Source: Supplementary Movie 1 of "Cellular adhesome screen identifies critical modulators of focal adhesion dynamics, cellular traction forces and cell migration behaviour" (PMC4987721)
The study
The authors use siRNA to knock down adhesion- and cytoskeleton-related genes in human MCF7 breast cancer cells, and measure focal adhesion size, cell migration and traction forces.

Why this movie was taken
It is the mock-transfected control for a set of migration movies; the other four show single-gene knockdowns. The cells are MCF7-IGF1R, which overexpress the receptor for insulin-like growth factor 1 (IGF1), on collagen-coated glass after serum starvation. One panel, grey differential interference contrast (DIC), 20x objective; no fluorescent marker is shown. The printed clock runs from 00:00 to 08:03, read here as hours:minutes, about 7 min per frame over 70 frames. The methods give 10 to 14 min intervals, 3 h before and 7 h after adding 100 ng/ml IGF1; the movie does not match this exactly, and whether it includes time before IGF1 is not stated. No scale bar; the methods give 0.64 µm per pixel for the original images.

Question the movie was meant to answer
How do control cells behave over several hours in the IGF1 assay, in shape, position and contact with neighbours?

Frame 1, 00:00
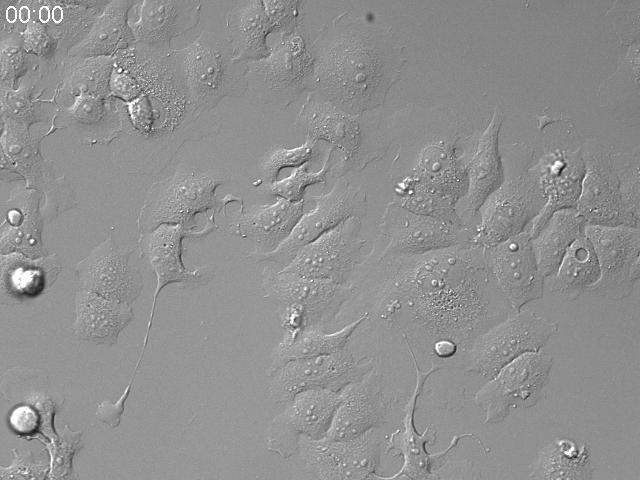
These are MCF7 cells, a breast cancer line that keeps much of its epithelial character, gripping collagen through integrins. Inside each cell, focal adhesions link those integrins to actin. In migrating cells generally, actin polymerisation pushes a thin lamella forward, new adhesions hold it, and myosin pulls on older adhesions until the rear lets go, while cadherin junctions tie neighbours together and restrain them. IGF1, through its overexpressed receptor, is known to activate PI3K and MAPK signalling and favour protrusion and junction loosening. This mock-transfected control sets the baseline against which loss of single adhesion genes will be judged.

At the start, most cells are already well spread and grouped in loose islands and chains, with thin lamellae facing open collagen and close-set borders between neighbours. Nucleoli stand out in many flat nuclei. Adhesion is uneven: one cell at an island edge keeps a long, thin process ending in a small spread foot, probably either a rear that has not detached or an exploring extension, and another, lower down, is narrow and branched. A few round, highly refractile cells are weakly spread, either mitotic or dying. One frame cannot show direction of movement, or whether IGF1 is already present.

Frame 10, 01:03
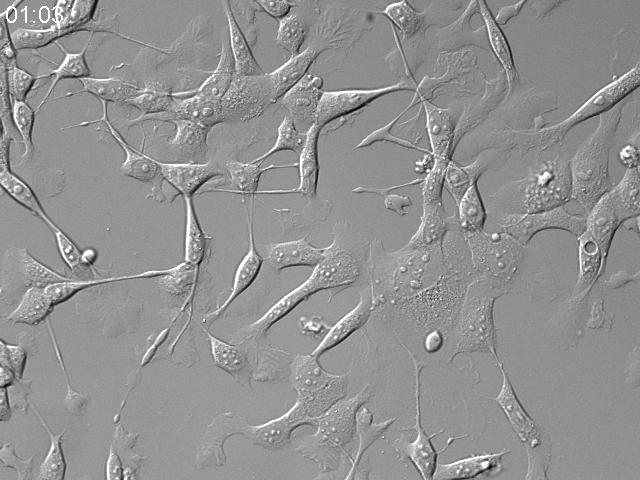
The cells pass from spread epithelial islands to a contracted, stretched network, with cell bodies narrowing and thickening faster than neighbours fully separate. The change starts within 14 minutes in the pair at the open left side, which shrinks to angular shapes trailing thin fibres. Across the field it is half complete on the left by about 00:28, in the middle by 00:49 and on the right only around 01:03. Many cells are now spindles joined by taut strands, while faint fan-like lamellae still extend from several ends, so protrusion continues alongside retraction.

Probably actomyosin tension rises as side adhesions and junctions weaken, leaving grip at the ends. IGF1 signalling could drive this, but a handling or medium change could too. The large granular cell stays broadly spread, so the response is uneven.

One division ends meanwhile. The refractile cell at the left edge has two touching lobes at 00:07; one body is still raised at 00:21, and by 00:49 the site holds low, nucleolated cells, as expected of daughters re-gripping collagen. The smaller round body carried on a narrowing neighbour stays compact and is more likely dead material. The spread foot on the long process becomes a compact spindle without a visible nucleus, joined by at most a faint thread, and shifts toward the cell bodies, so it is a late-detaching rear or a fragment shed from one.

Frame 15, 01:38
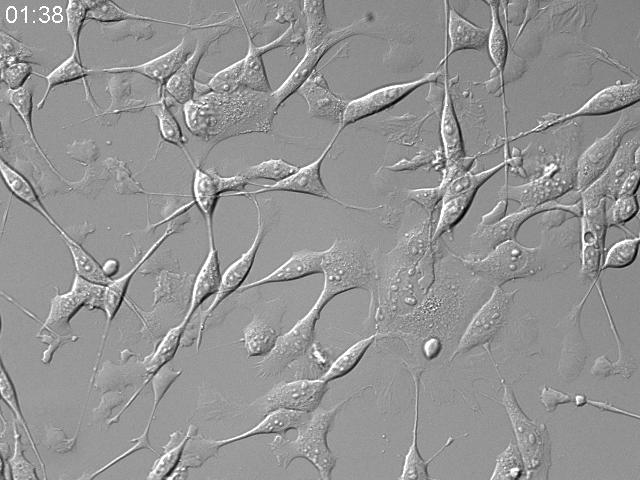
The cells remain contracted, but the network is now being rewired: links fail, neighbours draw together, and new links form. The clearest case is the long strand from the left pair. It lets go of the middle column by 01:17, keeps a small foot at its tip, swings upward, and by 01:38 meets a process sent down by a central hub cell. So these strands behave partly as exploring extensions, not only as late-detaching rears. The cells around the open box close into a compact row, while one strand below them turns from straight to curved, suggesting lost tension.

Thinning spreads rightward. A broad lamella at upper right collapses to a beaded fibre, and a flat neighbour of the large granular cell narrows to a spindle, though the granular cell itself stays spread. Thin flat patches on the cleared collagen are probably lamellae or retraction remnants. Myosin pulling against end adhesions, with loosened junctions, would fit; IGF1's role remains unproven.

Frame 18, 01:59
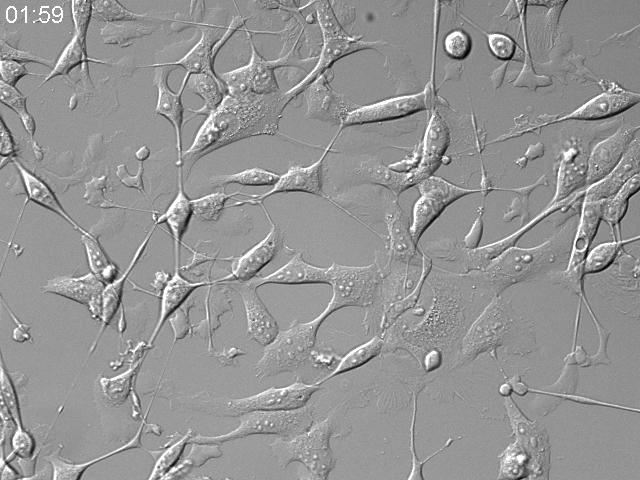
The cells now lose or shed peripheral grip faster than they make it, and some contracted bodies leave their ends behind. In the upper right, a polygonal cell and a spindle draw together by 01:45. The spindle rounds first, by 01:52, into a granular sphere with no visible nucleoli; the polygonal cell follows by 01:59 but keeps clear nucleoli. Mitotic entry is therefore likely for the first, and adhesion loss under tension for the second. The spindle's long strand breaks from its body and stays on the collagen as a thin thread, while a flat patch beneath the polygonal cell condenses into a teardrop of cytoplasm.

Protrusion continues nearby: a cell sends a thin process across open collagen, and its tip fans out. The vacuole-filled cell beyond it withdraws its lamella and narrows to a wedge.

On the left, several thin patches contract into ragged stars or clumps. This refines the earlier reading of them as lamellae or remnants: some are still active cytoplasm, attached by threads or recently severed, probably still containing actomyosin. The large granular cell at centre stays spread.

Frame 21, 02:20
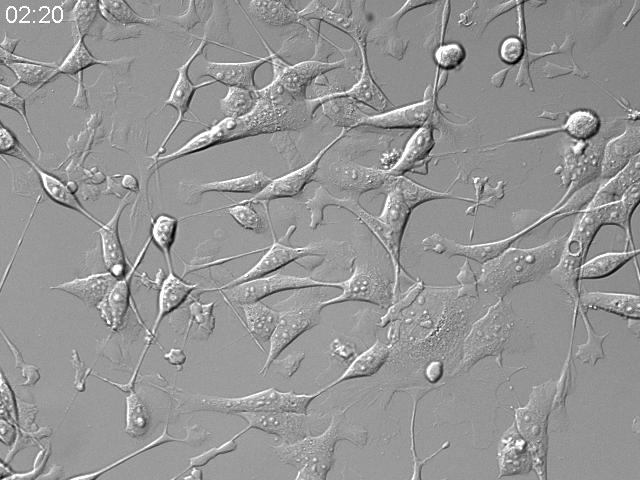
Tension release and re-spreading now run side by side, so the shift away from net loss of grip is only partial. The hub cell on the left loses its upward strand and becomes a compact, refractile body by 02:13, still tied to the cell below. A spindle at upper right rounds within the same 7 minutes, keeping a tapered tail. Its even, nucleolus-free outline suits mitotic entry, in which adherent cells dismantle matrix adhesions before dividing (PMC6122981), though failed end adhesions could also act this fast. The two earlier round cells remain undivided.

A central cell shows how recoil reshapes a body: its long strand detaches by 02:06, is a stub by 02:13 and is absorbed by 02:20, leaving the cell stretched along its remaining links. Actomyosin or membrane tension probably drives this.

Just below, a contracted cell first pushes out a blunt, knobbly projection, then fans a thin lamella sideways. A neighbour to the right extends a curved, lobed process onto open collagen. Rounding or narrowing is therefore not a one-way collapse in every cell; some probably rebuild actin-driven protrusions. The large granular cell stays spread.

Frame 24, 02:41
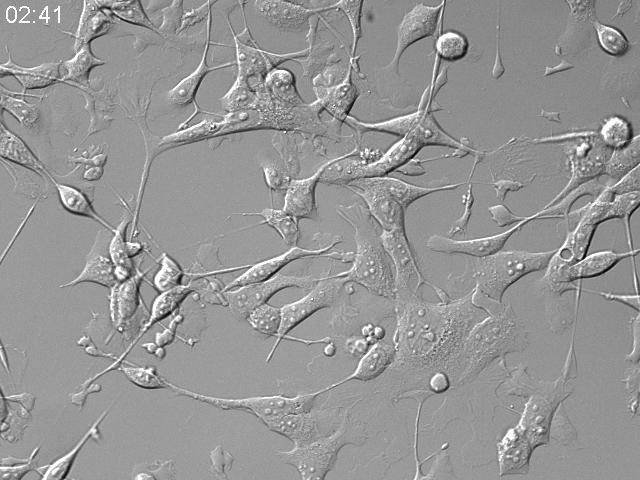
Rounding proves reversible in at least one cell. The nucleolated one of the pair that rounded by 01:59 shifts sharply between 02:27 and 02:34, leaving a teardrop of cytoplasm behind. By 02:41 it is an oval, undivided cell with a visible nucleus, drawn out along a process to a flat neighbour. That favours lost adhesion over mitosis for this cell. The other two round cells remain undivided.

Recoil also draws cells together. A central spindle withdraws its long arm by 02:34, and with two neighbours it forms a compact trio. In the upper island, a cell's arm releases and its body rounds by 02:41, nucleoli still visible, probably under actomyosin tension. The hub cell settles against the cell below.

Protrusion continues: the polygonal cell above the large granular cell spreads a broad, ribbed lamella into space beside its neighbour, probably by actin assembly. Lower left, a once-dangling cell joins the chain beneath the open area. Several thin patches break into blebbed clumps, so these pieces, with no visible nucleus, are contracting here; whether they could spread again is not shown.

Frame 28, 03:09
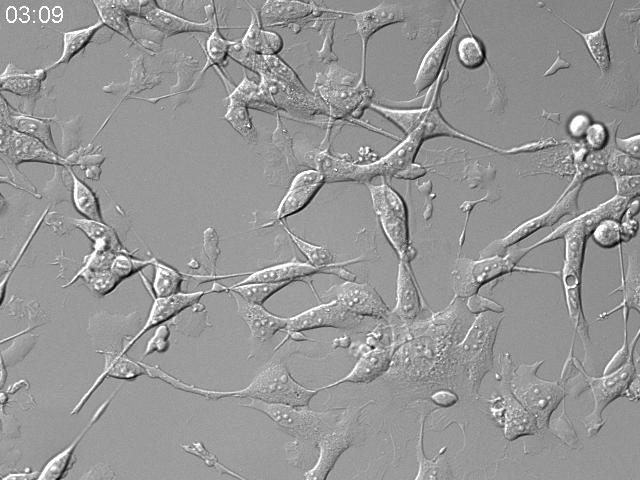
At least one round cell is now completing division while the surrounding network keeps recoiling and rebuilding. The round cell beside the right-hand cluster stays whole through 02:55, pinches into two blebbing lobes by 03:02, and forms two smooth, similar bodies by 03:09, as expected when an actomyosin ring drives cytokinesis. Mitosis therefore explains this rounding. It does not explain every one: the cell that elongated by 02:41 is compact again at 02:48 with its nucleoli still plain. The other upper round cell remains undivided.

Just below, a cell's broad front recoils into a bulb by 02:48, then broadens again by 03:02 and reaches its nucleolated neighbour by 03:09. Such quick recovery suggests local loss of grip, with actin assembly intact. A nearby cluster of rounded cytoplasmic fragments also flattens by 03:02, so pieces without a visible nucleus can spread for a while.

Elsewhere the cell bridging the top of the open area withdraws its long arm, which is gone by 02:55, and shortens into the upper island, probably under contractile tension.

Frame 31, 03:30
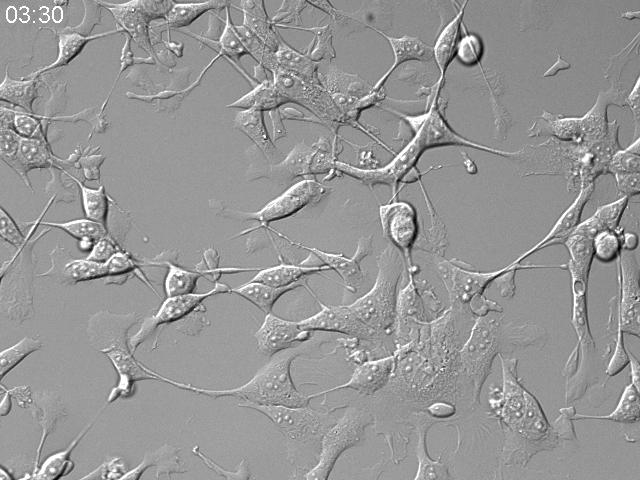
The newly divided pair re-enters the adherent layer, and the daughters do so one after the other. Both are still smooth and round at 03:16; one flattens by 03:23, with its sister still raised, and by 03:30 both have spread over the collagen, with thin lamellae at their margins. This supports division over adhesion loss, and probably reflects integrin re-engagement and renewed actin assembly after mitosis. The other upper round cell remains undivided.

Just left of centre, the apparent spindle in the vertical chain does the reverse. It is probably two overlapping cells, since two outlines run side by side within it. Its upper end narrows its hold by 03:23, and by 03:30 one body has thickened into an oval lying over an angular partner, with a beaded tail to the cells below. Failed grip under myosin tension or mitotic rounding could explain the oval. Beside it, a neighbour fans a broad lamella upward.

On the left, the pair's long lower strand withdraws between 03:16 and 03:23. The once-dangling cell nearby then spreads, and a blebbed fragment ends up at its edge, probably pulled there.

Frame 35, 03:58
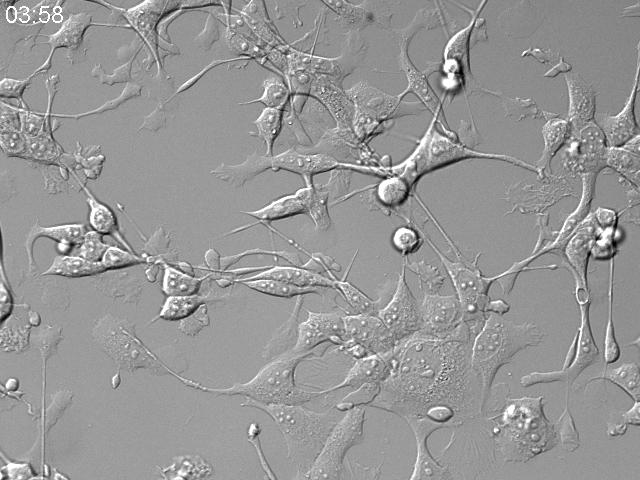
The two overlapping cells in the vertical chain now come apart, and they lose grip at different times. By 03:37 one is a smooth sphere and the other a smaller teardrop; no cleavage furrow is seen, so this is separation rather than division. The sphere lodges beneath a pair of large branched cells, joined closely enough to look like one, and stays undivided, leaving mitotic rounding possible. The teardrop stretches between sphere and island, loses its upper link by 03:51, and snaps into a sphere by 03:58, as expected if cortical tension outlasts anchorage.

The long-undivided upper round cell, and another beside the right-hand cluster, break into uneven, highly refractile lobes. Blebbing late cytokinesis and apoptosis would both look like this, so their fate is open.

Lower left, a taut strand releases by 03:44 and its former anchor cell flattens over collagen. Above the large granular cell, neighbours draw into a close-bordered group, so cohesion is probably returning locally.

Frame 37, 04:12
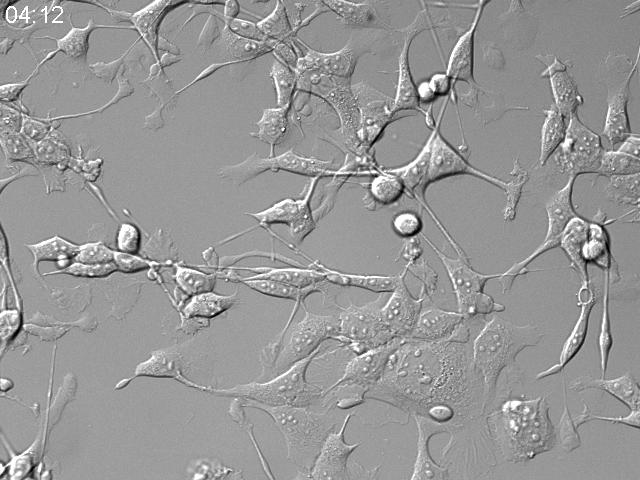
Division now looks likelier than death for the upper round cell. Its uneven refractile lobes shift at 04:05 and settle by 04:12 into two smooth, similar spheres touching each other; vigorous blebbing is common in late cytokinesis. The lobed body in the right-hand cluster also becomes smoother, but its outcome is less clear.

Around these cells, tension keeps breaking long links. The right arm of the branched pair stays taut until 04:05, then lets go of the right-hand island and shortens by 04:12. The ragged sheet at its tip condenses into a crosswise foot, suggesting that grip gave way gradually, and its former partner tapers to a free point.

Lower left, the recently flattened anchor cell withdraws its lamella and contracts along its remaining strand, so that spreading was short-lived. The hub cell above the left row rounds up, through lost grip or mitotic entry. The sphere formed by the teardrop stays round, with small blebs gathered beneath it.

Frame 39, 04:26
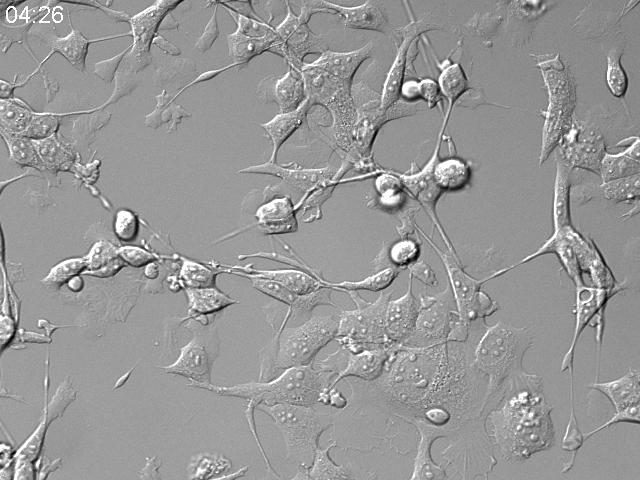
The network keeps shedding tension while more of its rounded cells prove mitotic. The sphere beneath the branched pair is whole at 04:19 and pinched into two similar bodies by 04:26, so mitotic rounding, probably ending in cytokinesis, now explains it. The lobed body in the right-hand cluster flattens along its neighbours, which argues against apoptosis and suits re-spreading after division. The upper pair stays mostly rounded.

Of the two branched cells, the right one thickens toward its forked foot by 04:19, then rounds within 7 minutes into a smooth sphere, while its partner stays stretched and nucleolated. Mitotic entry and failed grip under cortical contraction are both possible.

In the right-hand cluster, a cell broadens upward by 04:19 and by 04:26 forms a thick column to the flat group above. Its older link to the granular island is drawn out at the same time into a thin, straight strand, so the cell body shifts toward one anchorage while tension builds on the other. Lower left, the contracted anchor cell severs its trailing foot, leaving a spindle-shaped fragment.

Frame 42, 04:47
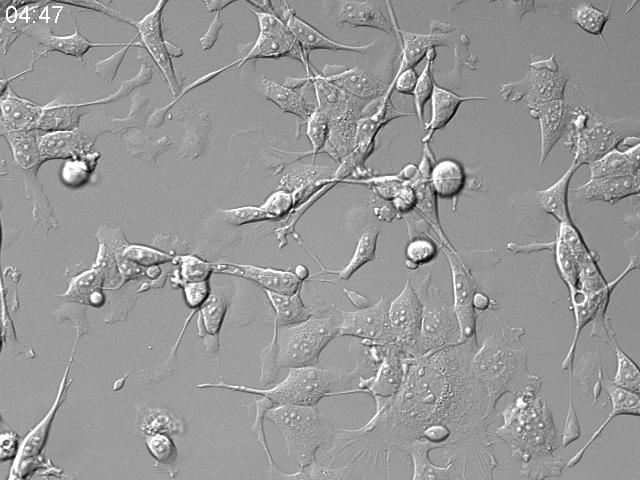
Daughters re-attach while tension still breaks links and carries loosened cells toward whatever anchorage remains. In the upper pair, one body stretches into a spindle from 04:33 while its sister stays round longer and then dulls and flattens, which supports division. The pair beneath the branched cells also spreads unevenly: one flattens along the arm, the other remains lobed. The rounded cell beside them becomes a larger, smooth sphere, so mitotic entry now looks likelier than failed grip.

On the left, the rounded hub cell loses its lower link by 04:33 and is drawn up to the upper island by 04:47, probably by contraction of its remaining strand. The row it leaves fans lamellae by 04:40, so tension release may have helped spreading.

The long, straightened link between the right-hand cluster and the granular island gives way by 04:33, leaving a scrap in the gap; its right-hand cell reaches a blunt process back into that gap by 04:47. Lower left of centre, a polygonal cell frees its side strand and narrows beneath two refractile neighbours.

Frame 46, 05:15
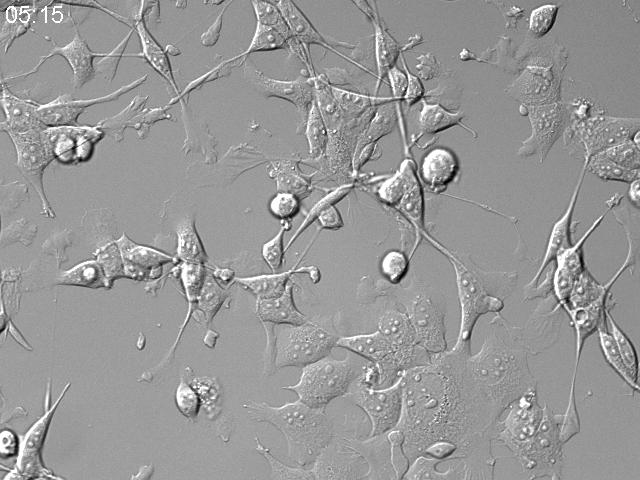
Division and re-adhesion now proceed while the network keeps shortening. Beneath the upper left island, the rounded former hub cell becomes two-lobed by 04:54 and two similar bodies by 05:01. Mitosis, probably ending in cytokinesis, therefore explains its rounding better than lost grip, and its drift to the island happened during loosened mitotic adhesion. The large sphere and the smaller one derived from the teardrop remain undivided.

In the centre, a small spindle trailing a thin tail turns upright, widens its base by 05:08 and lies beneath the arm by 05:15, probably drawn or crawling toward other cells. The arm's end swings downward, and between 05:08 and 05:15 its inner cell rounds, linked to its neighbour by a blebbed thread. Failed grip under cortical tension or mitotic entry could explain that.

A cell left of the granular island retracts its long arm from 05:01, while its lower neighbour broadens over collagen. The right-hand cluster loses its blunt process into the gap, so protrusion there was short-lived.

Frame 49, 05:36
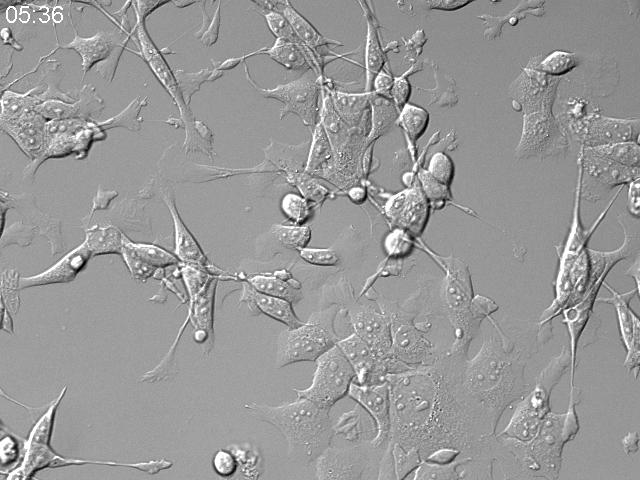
Mitosis explains the large sphere beside the central pair: it resolves into two similar bodies by 05:22, and by 05:36 one flattens while its sister stays raised. The former hub cell's daughters re-spread sooner, going from refractile lobes to a low-lying part of their island by 05:29. That supports the earlier reading of its rounding as mitotic.

Tension release still reshapes undivided cells. The central diagonal spindle loses its lower hold by 05:22, shortens to a plump oval, and is a small smooth sphere tethered between neighbours by 05:36, as failed end grip under cortical contraction would produce. Two small cells beneath the arm line up, detach from the chain below by 05:36 and begin to flatten, so recoil does not prevent re-adhesion. The arm's rounded inner cell and the teardrop-derived sphere remain undivided, the latter drawn against the central pair.

At upper right, a loosened cell rounds, contacts the flat pair by 05:29 and elongates over it, probably regaining adhesion through that contact.

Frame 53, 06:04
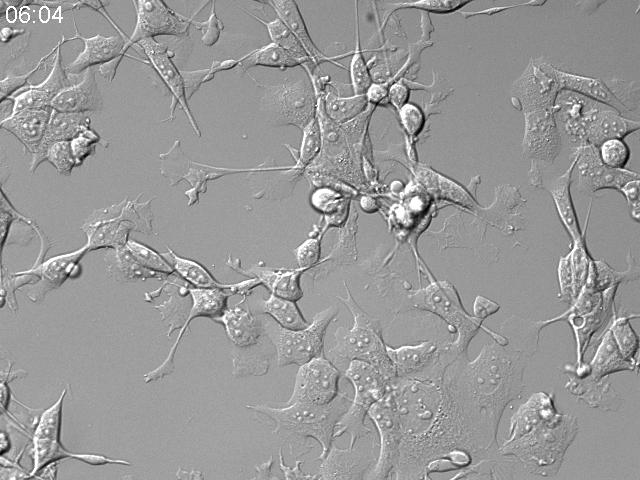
The two small cells beneath the arm turn their re-adhesion into a bridge, which then pulls them apart. They elongate in line by 05:50 and span from the lower chain to the central sheet by 05:57. By 06:04 the upper one is packed against the rounded cell and the lower one is compact, with a beaded thread between them. Crawling probably made the link, and contraction then shortened each cell toward its firmer anchorage.

Beside them, the raised mitotic sister elongates from 05:43 and fans a lamella over open collagen by 06:04, so it too is re-spreading. The teardrop-derived sphere grows ragged, then joins a mass of refractile lobes by 05:57; earlier lobed cells proved to be dividing, so death is not assured. At far right, a flat cell is round by 05:57, probably entering mitosis.

Recoil continues: the right-hand cluster's lower strand releases by 06:04, leaving its former partner compact. The granular island's upper cells narrow and gaps open, so its earlier regained cohesion is not stable.

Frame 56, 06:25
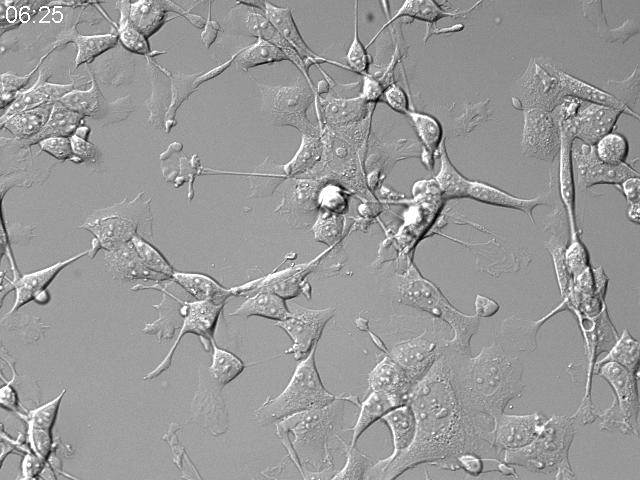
Contraction still dominates, but the network replaces some links as fast as it loses them. Beneath the central rounded cell, the lower small cell is drawn off the chain after 06:11 and flattens higher up by 06:18. A chain cell lengthens its own process into the gap over the same minutes, and by 06:25 this forms a straight strand to the centre, probably pushed out by actin and then tensioned by myosin. The rounded cell above it becomes lobed and very refractile, but its fate is unclear.

The mitotic sister's broad spread is brief: its lamella collapses, leaving thin remnants, and the cell draws out into a tapered process.

At upper left, a spindle withdraws its long tail by 06:11 and becomes oval, while a neighbour's process fans toward the vacated collagen. The right-hand cluster stretches, its upper spindle reaching the flat group above and its freed strand lengthening downward. The granular island narrows, opening a large gap, although its lower-right neighbours flatten. Lower left, a cell hanging beneath the chain puts out a thin lamella and starts to move away over open collagen. The far-right round cell remains undivided.

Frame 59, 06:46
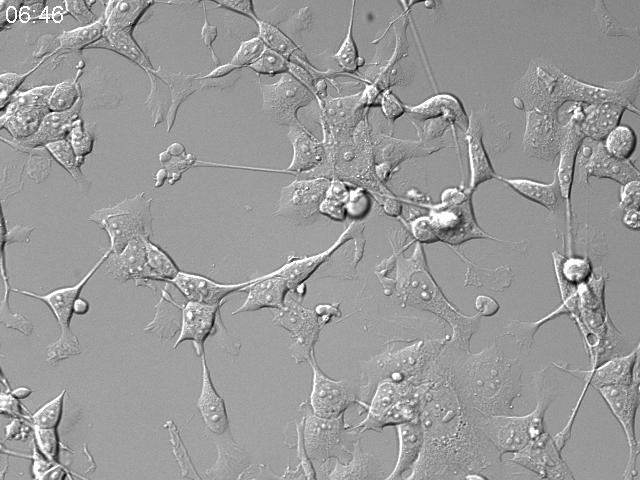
The cells keep swapping old links for new ones, and directed movement now accompanies the recoil. Lower left, the cell hanging beneath its neighbour advances steadily over a thin lamella, stretching its short attachment into a long straight tether, while the neighbour withdraws its other arm by 06:46. Front adhesions probably hold while the rear junction or membrane link has yet to release.

In the centre, the tapered process resolves by 06:32 into a plump spindle with its own nucleus-like spots, so I probably mistook a second cell for a process. By 06:46 it reaches the right-hand cluster's upper spindle, and its partner stands upright, joined above to a cell bent into an arch. The refractile mass below partly flattens, which argues against wholesale death.

The lobed central cell becomes a smooth sphere beside granular lobes by 06:39; uneven cytokinesis and apoptosis both remain possible. A right-hand cluster cell rounds within 7 minutes, through mitotic entry or lost grip. At upper left, rounded bodies re-spread into a polygonal sheet. The far-right sphere remains undivided.

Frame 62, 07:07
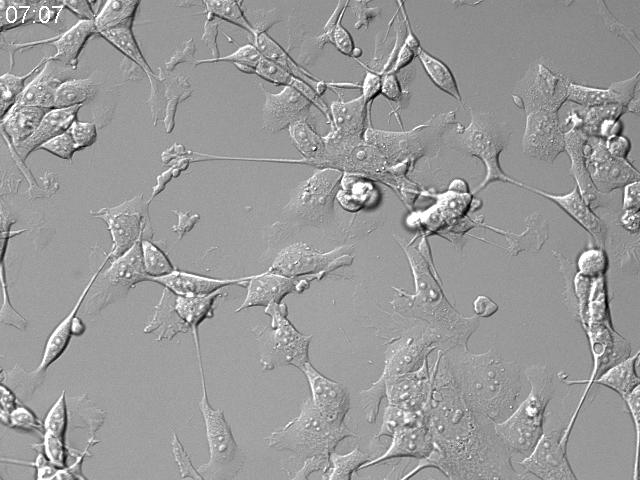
Release of one bent cell shows how much of its shape was held by pull from neighbours. The arched cell thins at its outer end by 06:53, separates from the upright cell by 07:00, and straightens into a spindle still anchored to the upper group. The long strand crossing it disappears over the same interval. The freed upright cell flattens and fans a lamella upward, as a lamella from the central sheet advances toward it, so tension release and actin-driven spreading are probably linked here.

The far-right sphere pinches between 06:53 and 07:00 into two similar bodies, supporting mitosis. The refractile mass below the upright cell withdraws its fan to fibres and thickens, so the flattening I noted at 06:46 was temporary. The lobed central cell stays unresolved.

At lower left, the advancing cell keeps lengthening its tether. A second cell, carrying a small round body near the left edge, loses its left arm by 06:53 and follows a lamella outward, trailing a lengthening tether of its own, so front advance with a held rear is not a one-off. Above them, the blebbed end of the long horizontal strand stretches downward and by 07:00 reaches the left chain, making a new, possibly passive, link.

